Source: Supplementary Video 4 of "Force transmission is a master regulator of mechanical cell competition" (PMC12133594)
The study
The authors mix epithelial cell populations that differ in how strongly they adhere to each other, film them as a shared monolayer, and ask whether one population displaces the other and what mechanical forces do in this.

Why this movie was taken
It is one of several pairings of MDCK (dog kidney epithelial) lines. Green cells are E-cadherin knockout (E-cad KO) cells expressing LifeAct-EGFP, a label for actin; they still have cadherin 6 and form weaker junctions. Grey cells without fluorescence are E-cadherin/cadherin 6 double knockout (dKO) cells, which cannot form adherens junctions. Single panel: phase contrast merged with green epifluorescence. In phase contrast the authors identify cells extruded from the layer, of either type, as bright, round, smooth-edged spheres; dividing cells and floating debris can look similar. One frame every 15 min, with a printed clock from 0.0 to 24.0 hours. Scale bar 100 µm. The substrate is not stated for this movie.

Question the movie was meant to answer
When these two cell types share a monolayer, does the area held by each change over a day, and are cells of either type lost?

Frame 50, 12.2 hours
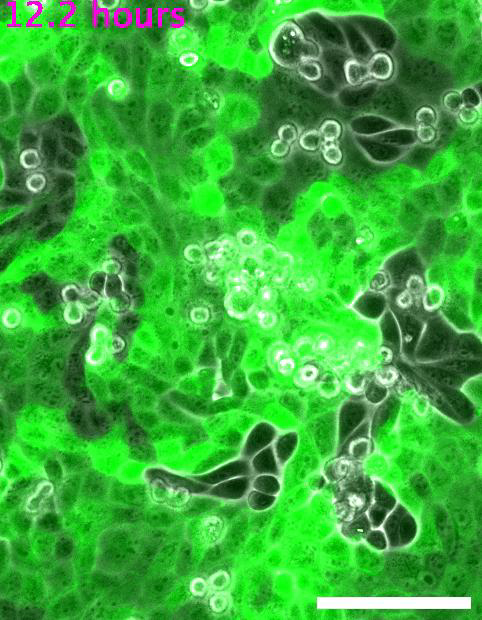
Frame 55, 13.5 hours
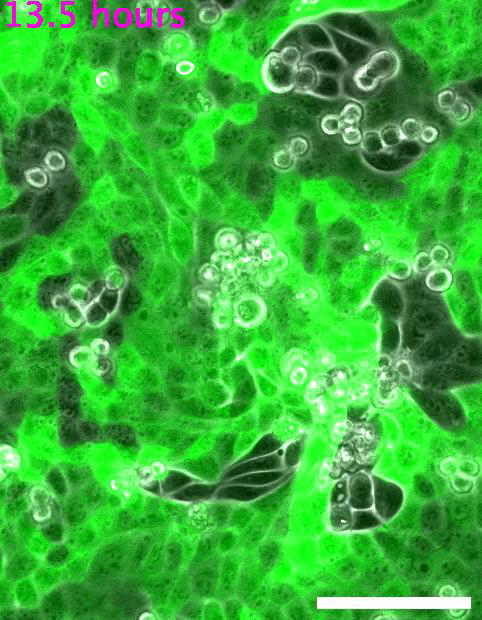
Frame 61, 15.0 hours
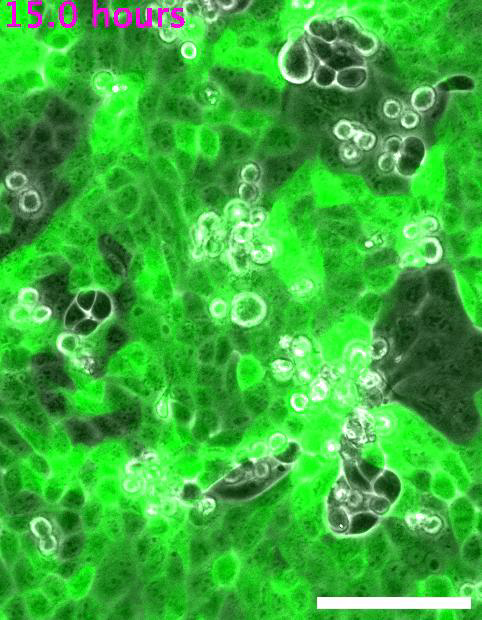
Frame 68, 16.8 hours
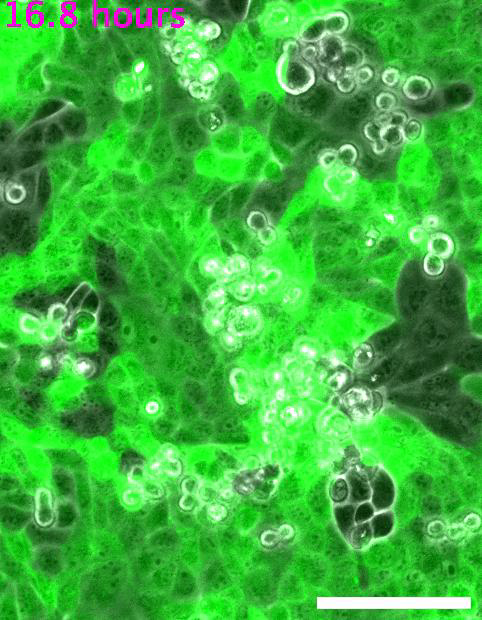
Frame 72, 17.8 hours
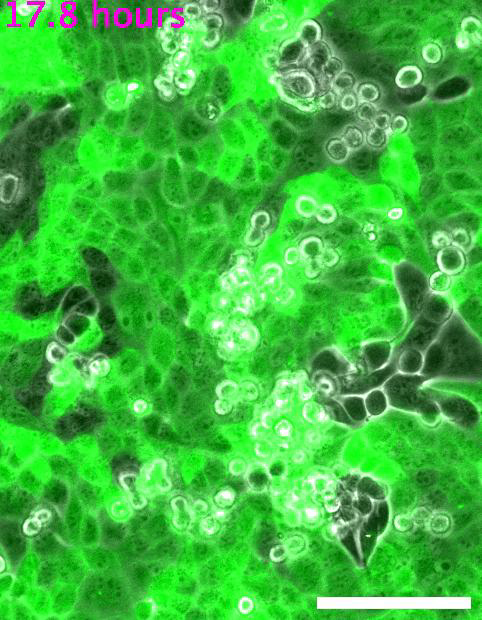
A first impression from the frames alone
DKO cells form a flat, straight-sided fan converging on a point, as if load crosses many cells without adherens junctions. Seen: at 14.2-16.8 hours the island is broad and roughly triangular, with faint internal borders. By 15.8-16.8 hours fine lines and long cells converge on its left tip. By 17.0-17.8 hours it becomes branched and bright-bordered. The central island at 0.0-1.2 hours also has long cells fanning toward its ends. Inference: the shape suggests tension coordinated over several cells, which conflicts with my notes' proposal that dKO cells bear load singly. Desmosomes, tight junctions, other cadherins or a deformable substrate could carry it; independent crawling along parallel paths could also make a fan.

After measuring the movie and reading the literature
Fan-shaped cell patch moves no more in step
In one patch of cells lacking adherens junctions, the cells flatten into a fan for about two hours before it breaks up, but while the fan lasts they move no more in step than neighbouring cells with weak junctions, so the shape alone is not evidence that load is shared.

The decisive tests, recoil after a laser cut or a stress correlation length in dKO cells, cannot be run from this movie. What follows concerns shape and motion in one island.

The first reader saw dKO cells, which lack adherens junctions, form a fan converging on a point, and read it as tension crossing several cells. The shape is real, with qualifications. From about 13 to 16 h the right-hand island roughly doubles in area and its bright phase borders fade. Fine lines then point to its left tip, and from 16.8 to 17.0 h it begins to turn into a bright-bordered, branched form. But the island runs off the right edge of the image, the tip lies beneath extruded spheres, and two cells are probably dividing as the borders brighten. Only 3 of 12 frames score above the 95th percentile of same-shaped E-cad KO patches, and similar scores recur after break-up. Convergent bundles are also visible by eye among E-cad KO cells in Video 3, so the look is not confined to dKO cells.

The first reader named uncorrelated spreading as evidence against shared load. Optical flow, which recovers an imposed pull in this low-texture region, gave that partly. In the three windows covering the spreading, polarization was at the 9th, 2nd and 10th percentiles of E-cad KO patches; in the two later windows it was ordinary, at the 82nd and 38th. Apart from mean drift, motion loses correlation at roughly 25 um, as in E-cad KO patches. Since those cells have weak junctions, this likeness does not exclude coupling.

Some measurements point the other way. At 16.0-16.8 h the island drifts toward the tip, opposite to most nearby green motion. In one frame inward speed falls with distance, as a pull from the tip would give, but not in the next. After break-up the island moves more in step than the green average, where flow is less reliable.

The plainest account is spreading without unusual coordination, then re-compaction. Border brightness falls as area rises (r = -0.75); crowding as the cause, and each cell bearing its own load, are untested. Pull by extrusion or tension through other junctions remain possible: load sharing is unsupported, not disproved.

The source-paper parts I opened do not report the fan. Fig. 1i shows dKO compressed on average with a wide spread; correlation lengths cover WT and E-cad KO only. Supplementary figure pages were not viewed. The nearest opened paper, PMC10112887, already links alignment defects to extrusion. What is left is one descriptive case.

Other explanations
(a) Multi-cell tension through desmosomes, tight junctions or residual cadherins: about 15%. For: these junctions persist in E-cad KO cells; tipward drift at 65-67; green-like correlation length. Against: low coordination in 3 of 3 windows covering the spreading phase. Desmoplakin staining is of WT/E-cad KO cultures, not dKO; no dKO recoil or stress correlation was found.
(b) Extrusion or contraction at the tip pulls neighbours: about 18%. For: focus on the sphere cluster at 66-68; tipward drift; at frame 66 inward speed falls with distance (5.14, 3.40, 1.55, 1.40 px), as a local pull would give. Against: no such decay at 67 (0.34, 1.43, 2.02, 1.67) and a non-monotonic profile at 65; spheres are there from frame 50, before the fan.
(c) Shape set mainly by the E-cad KO boundary and image crop: about 7% as sole cause, but a certain contributor.
(d) Two probable mitoses help the break-up: 1 event, a possible contributor, not tested.

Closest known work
Nearest opened: PMC10112887 (passages), simulations plus cited MDCK experiments linking extrusion sites to half-integer nematic defects and stress localization. Same: cell alignment near extrusions. Differs: no junction knockout; defects were not measured here.
PMC12133594 (passages and figures): stress transmission is shorter in E-cad KO than WT, and dKO lose. Differs: no dKO fan or correlation length found.
What is left as new: one description of a dKO island that flattens, converges and breaks up, with motion no more coordinated than E-cad KO patches.
Search results only, not opened: PMC6148251 (MDCK II mechanics and tight/adherens junctions), PMC9577410 and PMC6070948 (desmosomes and tension).

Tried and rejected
A first green-excess threshold failed (dKO area largely missed) and was replaced. Scrambled orientation alone was dropped as the null because ordinary green patches beat it. That flat texture blinds optical flow was rejected: imposed fields were recovered at r 0.86-1.0, with forward-backward error about 0.3 px at 60-66; the imposed pull was somewhat larger than the real motion. At 68 the error is 0.75 px, and later frames were not checked, so break-up flow and the 71-75 polarization are less reliable. A special coordinated pull suggested by a check was not upheld in a check. Percentiles come from overlapping placements in one field: descriptive, not p-values.

